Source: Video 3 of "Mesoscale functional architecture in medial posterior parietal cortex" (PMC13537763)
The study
The authors use a large field-of-view two-photon microscope to image thousands of layer 2/3 neurons at once in and around the posterior parietal cortex (right hemisphere) of awake, head-fixed mice doing choice tasks.

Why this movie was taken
It is cited with the visually guided task. A natural video or black screen is shown to the left eye; after a 4 s sampling period, lick spouts approach and the mouse licks left or right for water or an air-puff. Neurons express the calcium sensor GCaMP6s (brighter when calcium rises). One mouse (#1), video-stimulus trials only, averaged and aligned to stimulus onset (0 s). Left panel: left-choice trials (magenta). Centre: right-choice trials (green). Right: overlay, white where both are similar. Each field is 3 x 3 mm, 5.5 frames/s; clock in seconds, upper left. Pixels are divided by their mean; those less than 5% above baseline are black. The first frame is the average image with area outlines: S1t (trunk) and S1b (barrel) somatosensory, A, AM, RL, PM, V1, RSC.

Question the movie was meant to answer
Where and when are neurons active during the stimulus and choice, and does activity differ between left- and right-choice trials?

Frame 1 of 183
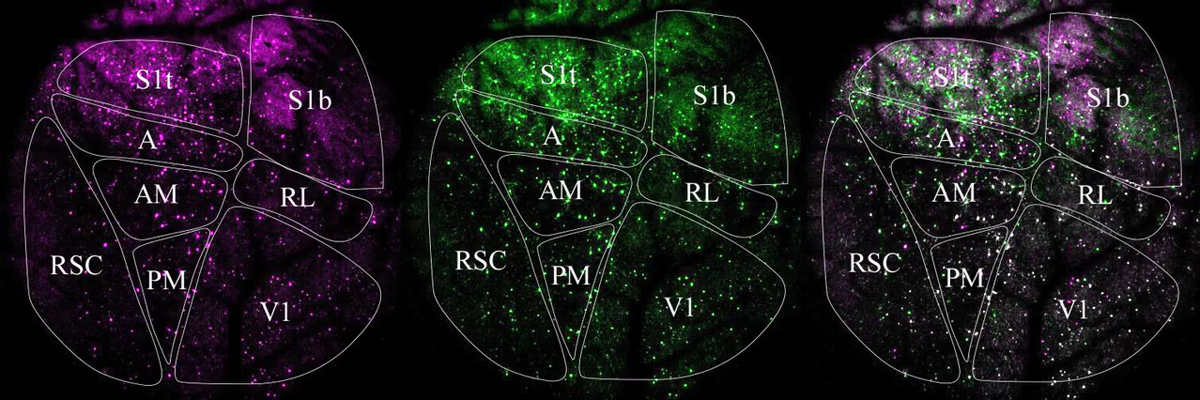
Layer 2/3 neurons across the mouse's right posterior cortex report their firing through GCaMP6s, which brightens as spikes let calcium in and fades over roughly a second, so the signal trails and smooths the spiking. V1 receives left-eye input through the crossed visual pathway and feeds higher areas RL, AM, PM and A, while S1t and S1b represent the trunk and whiskers. RSC lies along the midline. Because every trial here uses the video, the left/right comparison holds the visual stimulus constant and asks where activity follows the choice. The two choices also differ in outcome, so water or air-puff, licking and posture could contribute to any difference.

This opening frame is an average and says where activity occurs, not when. In V1, PM and much of AM, active cells are scattered and mostly shared between choices, as expected if they follow the common stimulus. S1t and neighbouring A hold denser activity, with left-preferring, right-preferring and shared neurons intermingled. S1b shows diffuse patches, probably largely neuropil (axons and dendrites), with left-choice activity stronger anteromedially and right-choice activity stronger posterolaterally. Whisker or face contact during spout approach or outcome might explain this, but only the timing can test it.

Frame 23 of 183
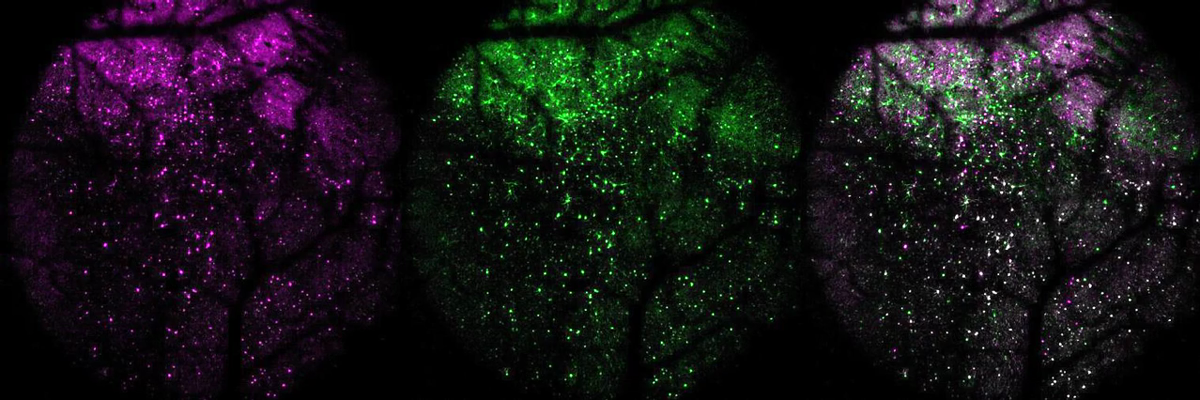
The neurons show no new activity here: the same cells keep the same brightness while the area outlines fade from the average image, and no trial clock has appeared. This still tells us nothing about timing.

Without the outlines, it is easier to see that active cells do not stop at area borders. The dense population in S1t and A thins gradually into AM. A loose band of active neurons then continues from lateral AM along the PM–V1 boundary, and many of these cells are shared between choices. Such cells could carry the common video signal from V1 into medial higher visual areas, though an average cannot separate that from activity around licking or outcome. V1 also has a faint, mostly shared haze between its cell bodies, probably neuropil. The dark branching gaps are blood vessels blocking light, so they should not be read as silent cortex.

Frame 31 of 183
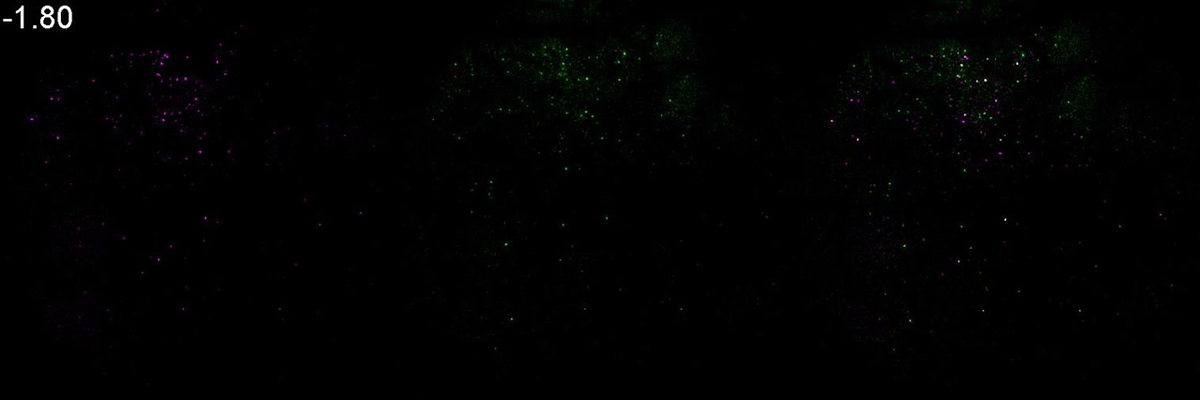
At 1.8 s before the video, the cortex is close to baseline, with sparse firing left mainly in S1t and neighbouring A. The clock has started and the display now shows only pixels at least 5% above baseline, so the darkness is not a sudden silencing. V1, PM and most of AM hold only isolated active cells, as expected without a stimulus.

The S1t and A neurons cannot be answering the coming video. Most of the brighter ones are active in only one of the two averages, and only about one in six is matched across both. Whatever drives them is therefore not a fixed step of the trial. Posture, running, calcium still decaying from the previous trial or the chance mix of trials in each average are all possible; choice bias or trial history could also contribute. This matters for reading single cells later, because averaging has not removed firing unrelated to the video.

S1b shows two faint hazy patches before right choices, with a haze over S1t, including anteromedial territory that favoured left choices in the overall average. That left preference must therefore arise at another time, which fits a later movement or contact signal but does not prove it.

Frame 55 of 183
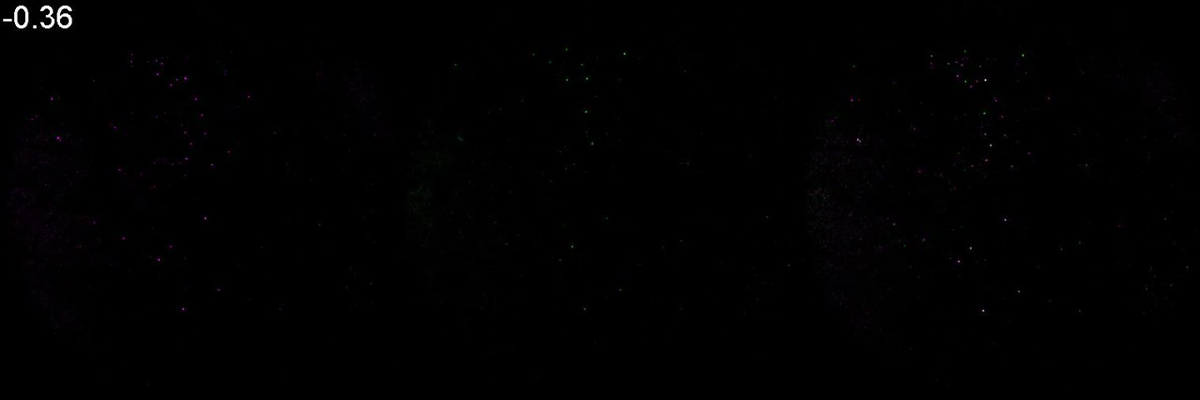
The S1t and A neurons quiet down as the video approaches, leaving the cortex nearer to baseline by 0.36 s before onset. The hazy S1b patches seen before right choices are almost gone by about 1.1 s before onset, while many cell bodies in S1t and A dim more gradually. This steady decline, with few new cells joining, favours calcium left from earlier movement, licking or outcome over preparation for the coming choice. The right bias in S1t and S1b fades with it, so trial history is a plausible source. A few neurons, including shared ones in S1t, A and V1, stay active throughout, suggesting ongoing firing rather than decay alone.

Meanwhile, a faint diffuse signal strengthens along the medial edge, probably in RSC, before both choices but two to three times more strongly before left ones. From about 0.7 s before onset a similar haze appears along the lateral edge of S1b, almost only before left choices. With no stimulus yet, these could be neuropil activity linked to arousal or expectation. Both barely clear the display threshold and lie at the edges of the field, where slow tissue movement could also contribute, so their origin stays tentative.

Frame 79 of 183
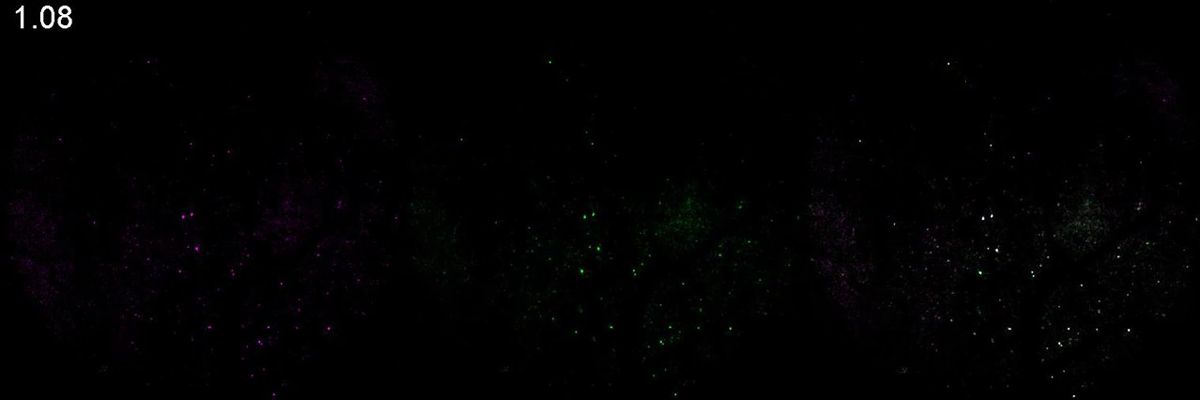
The video now drives neurons in V1 and the higher visual areas before both choices. From a near-quiet cortex at 0 s, a few cells in and around AM and PM and scattered cells in V1 brighten by 0.36 s. Many more join by 0.72 s, and the population is dense by 1.08 s. Most active cells are shared, and across V1 cells the two patterns are nearly identical (correlation about 0.96), supporting the suggestion that the band from AM along the PM–V1 border carries the common visual signal. The sampling and slow GCaMP6s rise cannot show whether V1 or AM fired first.

A hazy patch straddling the border of anterior V1 and RL emerges at about 0.72 s and strengthens by 1.08 s. It is probably neuropil, which pools axons and dendrites of many cells and responds strongly to visual stimuli in mouse V1 (PMC5519560). RL is biased toward the lower nasal field (PMC5218535), so content there may be driving it. It is only slightly stronger before right choices. One PM neuron near the V1 border responds earlier and more strongly before right choices, but is rising before left ones too by 1.08 s.

Meanwhile, S1t and A cells keep fading. The left-favouring haze in S1b and RSC began before onset, so the video cannot have started it.

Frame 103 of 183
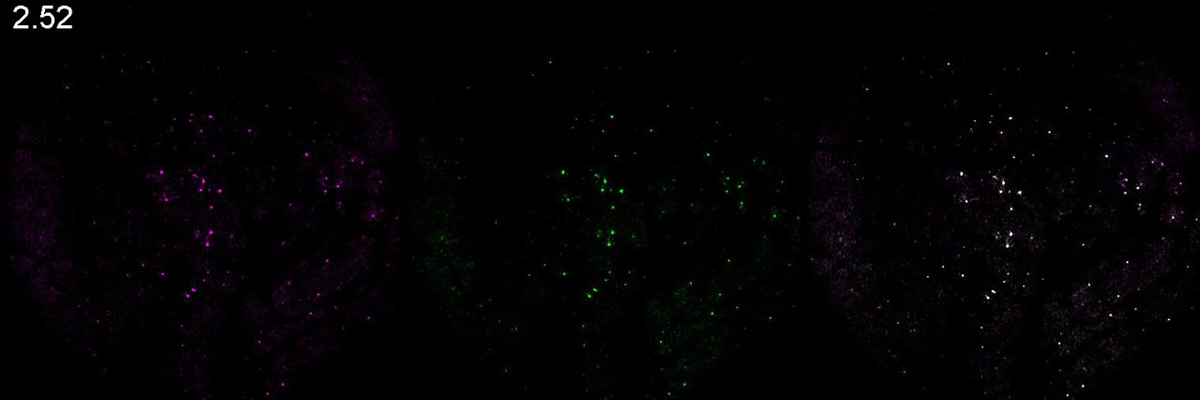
The visual population is changing membership rather than simply holding its onset response. The early cells in V1, PM and AM dim while a new set switches on between 1.44 and 1.80 s in anterior AM and in a lateral cluster near RL. More AM–PM neurons join by 2.52 s, and by 2.16–2.5 s the pattern no longer resembles that at 0.72 s. Because most cells respond before both choices, and at nearly the same moments, they are probably tuned to different parts of the same video.

The haze at the RL–V1 border falls to about a third between 1.44 and 2.16 s, as diffuse V1 activity gathers into patches. Both areas hold retinotopic maps in mice, so moving or changing content could shift their input; adaptation alone would not explain the new V1 patches.

The right-favouring PM neuron also responded before left choices, later and more briefly, and is gone by 2.52 s, so it carried no sustained choice signal. The RSC haze roughly doubles to a maximum near 2 s on both choices, still about twice as strong on left, and the lateral S1b haze grows mainly on left. Arousal or movement building during the video could contribute. A few S1t and A cells also begin to brighten by 2.34–2.52 s, nearly all of them shared or left-favouring.

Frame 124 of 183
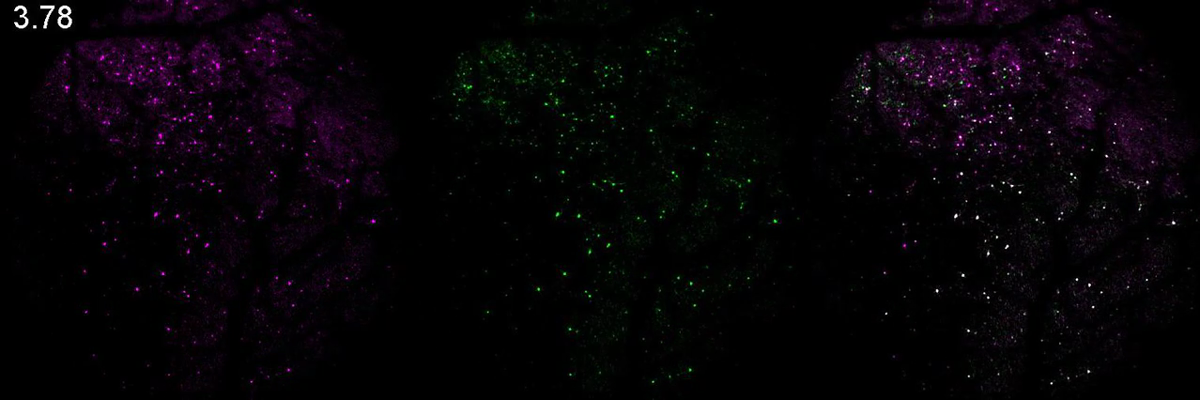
The somatosensory cortex is now recruited on top of the continuing video response. The few S1t and A neurons already active become many by 3.06–3.42 s, mostly before left choices. By 3.60 s a dense population with surrounding neuropil is active, and it strengthens by 3.78 s. It engages S1t, A and S1b widely before left choices, but mainly medial S1t before right choices. S1t reaches a given level about 0.3 s earlier before left choices. Since the right hemisphere mainly represents the left body and whiskers, leftward posture or whisking could explain this bias, though choice preparation remains possible. The rise comes before the nominal 4 s spout approach, so contact is unlikely to have started it. Temporal smoothing could smear a response back from 4 s and might account for the weaker right-choice rise, but it less easily explains activity already building at 3.1–3.4 s on left choices, which favours anticipation.

Visual neurons keep changing membership and stay largely shared: haze around AM, RL and V1 grows to about 3.24 s, then weakens, more clearly before right choices, while new cells join near AM and PM. The medial RSC haze falls to about a third of its peak by 3.06 s and is gone by 3.42 s, so its left bias was not a sustained choice signal.

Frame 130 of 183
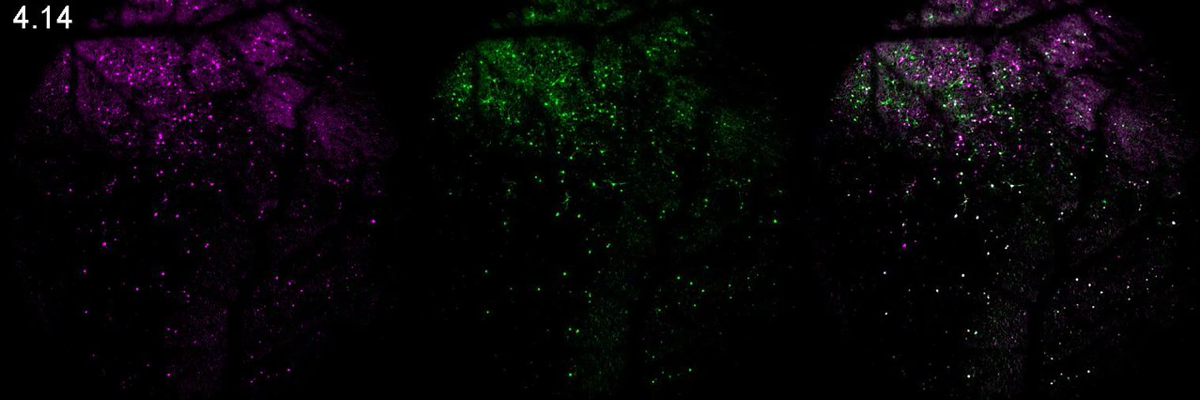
Somatosensory recruitment now spreads and speeds up as the trial crosses the nominal 4 s spout approach. Before right choices, S1t and A largely catch up: neuropil fills in around the active cell bodies by 3.96 s, then brightens sharply by 4.14 s, with weaker haze reaching S1b. Left-choice activity also grows, most clearly in anteromedial S1b, where it nearly doubles from 3.78 s. Part of the earlier left bias in S1t was therefore probably a difference in timing, while S1b still favours left.

Neurons preferring either choice are intermingled in S1t and A in about equal numbers, only about a quarter are shared, and medial S1t now matches between choices. A general arousal signal, or simply stronger left-side movement, would not easily explain this mixture. Posture and whisking probably contribute, and spout-evoked input or licking could be joining in by 4.14 s.

Several AM–PM neurons dim, so the visual ensemble keeps changing, but V1 is still mostly shared. In AM, a branched cell more than doubles its signal in right-choice trials and changes less in left ones, suggesting calcium is rising in its processes, probably dendrites.

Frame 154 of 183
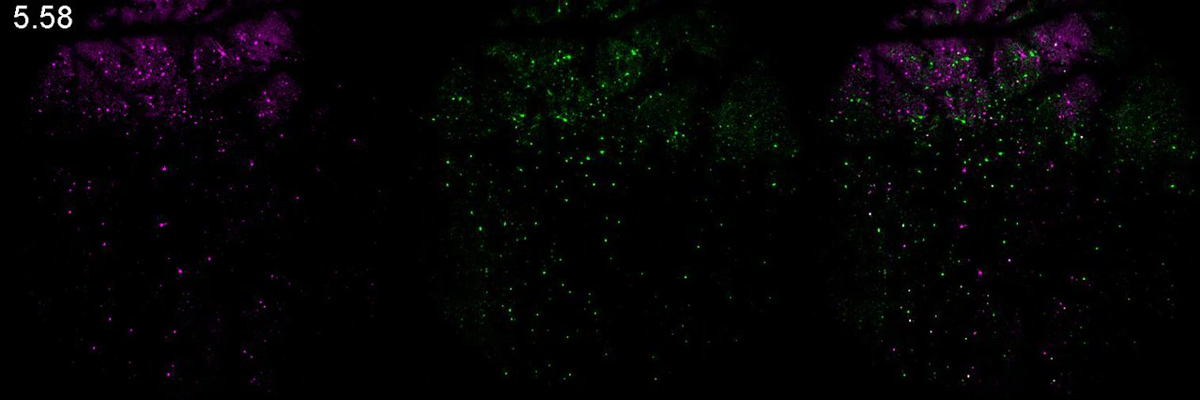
The somatosensory response peaks and then splits by choice within S1b. Around 4.5 s, neurons and neuropil in S1t, A and S1b are brightest in both choices, and right-choice activity spreads laterally. Posterolateral S1b then fades on left choices by 4.86 s but strengthens on right choices to about 5.04 s, while anteromedial S1b keeps favouring left. This is the map seen in the opening average, and its timing points to the spout, licking or outcome period. Because barrel cortex maps individual whiskers, the two choices may move or touch different whiskers, though water versus air-puff could also contribute.

Right-choice neuropil in S1t collapses by 5.58 s, leaving mainly scattered cell bodies, while left-choice haze outlasts it, so the left bias in S1t now partly reflects slower decline. Area A instead favours right throughout.

In the visual areas the shared ensemble breaks down from about 4.5 s and is almost gone by 5.58 s, replaced by largely separate neurons for each choice. Right-favouring cells dominate AM and PM; V1 holds both kinds in similar numbers. RSC neurons and a faint haze also rise on right choices, strongest near 5.2–5.4 s. The video alone cannot explain this divergence; movement, arousal or outcome probably contributes, though chance differences between the trial sets may add to it.

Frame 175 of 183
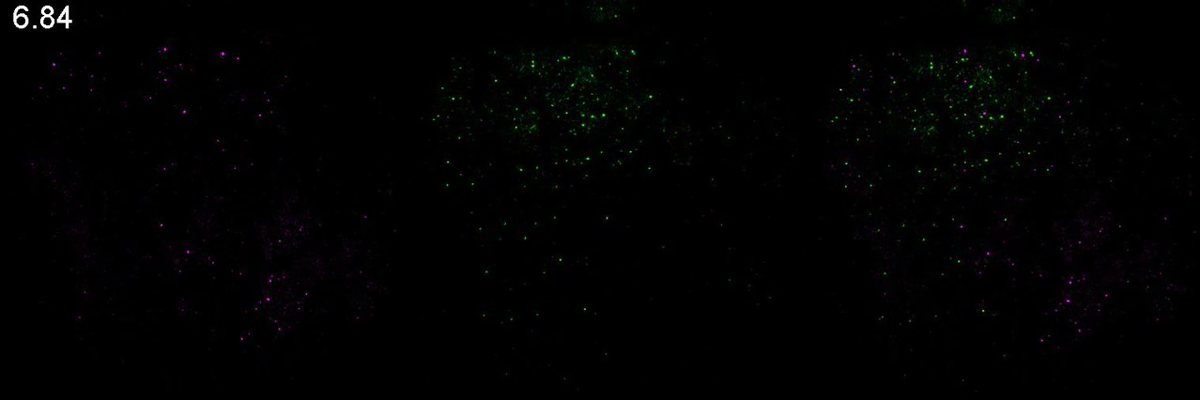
The somatosensory response is shutting down, but at different rates for the two choices. On left choices, neuropil in S1t, A and S1b fades steadily and is largely gone by 6.30 s, with anteromedial S1b last, leaving scattered cell bodies. One branched neuron at the anterolateral edge of S1t loses its visible processes while its soma stays bright, though dim processes drop below the display threshold sooner. This decline fits calcium clearing after firing drops. The posterolateral S1b patch on right choices also nearly disappears by about 6.3 s, so its preference belonged to a brief movement, contact or outcome event.

On right choices, by contrast, S1t and A stop declining at about 6.1 s and hold nearly steady to 6.84 s, so S1t now favours right too. The set is not simply the one seen at 5.58 s: some cells fade while others brighten. This needs continued firing, perhaps from licking, posture or outcome.

The right-favouring neurons in the visual areas dim and are largely gone by 6.3 s. Meanwhile, a cluster in central V1 strengthens on left choices from about 5.9 s to a peak near 6.5 s, and weak haze follows. Most of these cells were not active during the video, so this is a new response rather than decay or a return of the earlier ensemble, possibly from eye movements, arousal or a visual change, but the movie cannot separate these.

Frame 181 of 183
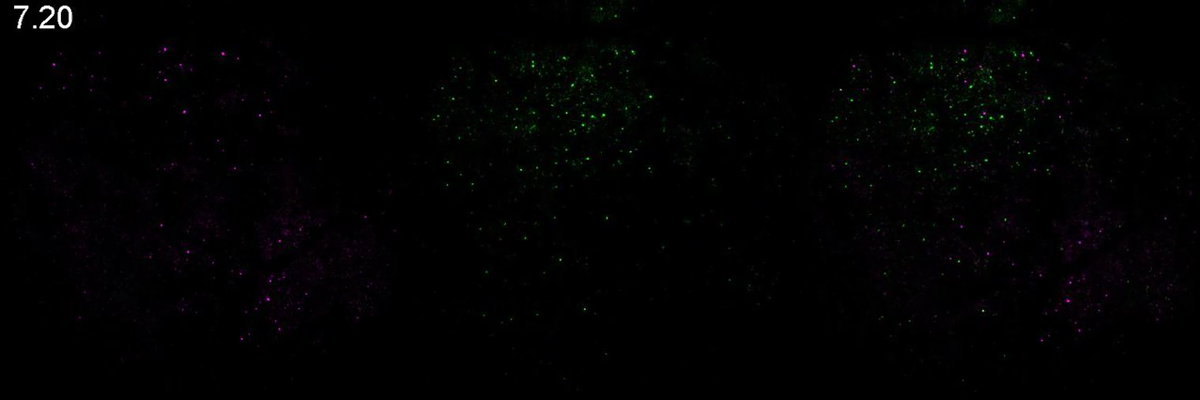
On left choices, the late visual response is now spreading through neuropil more than through new cell bodies. Between 6.84 and 7.20 s, haze strengthens around the central V1 cluster and reaches laterally and forward into RL. It also appears medially in AM and PM and more faintly in RSC, with the largest step at the end. The brightest V1 neurons in the cluster merely hold or dim slightly. Broad axonal input or weak activity in many processes could produce this, perhaps from arousal, eye movement or a change in what the mouse sees. The haze sits near the 5% threshold, so the underlying rise may be small.

On right choices, S1t and A neurons remain active with almost no fading, while visual areas keep just scattered cells. The two choices therefore leave the cortex in different states, somatosensory after right and visual after left. This comes well after the spout approach, so it more likely reflects ongoing behaviour or outcome than the decision itself.

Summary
Layer 2/3 neurons of the right posterior cortex turn visual and bodily input into overlapping calcium responses, which GCaMP6s reports with a lag. Before the video, S1t and A neurons, mostly different ones for the two choices, fade towards baseline, while faint haze, probably neuropil, rises in RSC and, on left choices, at the lateral edge of S1b. After onset, visual neurons switch on from about 0.36 s and are dense by 1.08 s. Membership then changes: by 2.52 s a new, largely shared set occupies AM, the PM–V1 border and the region near RL, probably following successive video content, and RSC haze has passed its peak near 2 s. S1t and A cells begin to join on left choices from about 2.5 s, and S1t, A and S1b are strongly recruited by 3.6 s, about 0.3 s earlier in S1t before left choices. Activity peaks around 4.5 s, near the spout approach, then S1b splits: anteromedial neuropil favours left and posterolateral neuropil favours right. From 4.5 to 5.6 s the shared visual ensemble gives way to largely separate neurons for each choice, right-favouring in AM, PM and RSC and mixed in V1. By 7.20 s, right choices leave S1t and A active, while left choices leave a weak rise around central V1. The late patterns probably reflect movement, contact or outcome.

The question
The movie answers this partly. It clearly shows where and when average activity occurs: video-period activity is mainly visual and similar for both choices (frames 79–103; correlation about 0.96 across V1 cells), while somatosensory activity builds before 4 s and dominates around the choice (frames 124–154). Choice differences are modest during early sampling, apart from hazy left biases, then strong in S1b, S1t and A from about 3.6 s and in visual areas from about 4.9 s, where the two patterns become nearly unrelated by 5.6 s (frames 124–181). It does not show whether these differences encode the decision. Whisking, posture, licking and outcome are not separated, there is no trial variability, and this is one mouse. S1t and A cells already differ between the averages before the video, so some single-cell differences could reflect trial history or sampling. The 5% threshold also hides weak activity and suppression.

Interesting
1. Shared visual neurons take turns between 0.36 and 2.52 s, each at nearly the same moment on left and right trials. They could tile the video's content, or mark elapsed time. I am confident of the turnover, less so of its cause. Shuffling, reversing or slowing the video would separate the two: content-tuned cells should move with the content.

2. On right choices, S1t and A hand over to a largely new set of neurons. Neuropil collapses by 5.58 s, only about a tenth of the cells bright at 4.5 s are still bright at 7.20 s, and most cells bright at the end were quiet at 4.5 s. Successive behaviours, such as reaching the spout and then licking or changing posture, could drive different cells, or the late set could reflect a few unusual trials. Confidence in the turnover is good, in its cause low. Unthresholded single-trial traces with face and body video would test it.

3. Left-choice activity rises in central V1 from about 5.9 s, mostly in cells that did not respond to the video, and haze spreads to RL, AM and PM by 7.20 s. This could reflect eye movement, arousal or a new visual input. The rise is visible but weak, so confidence in its cause is low. Pupil and eye tracking, with the same trials run in darkness after choice, would help.

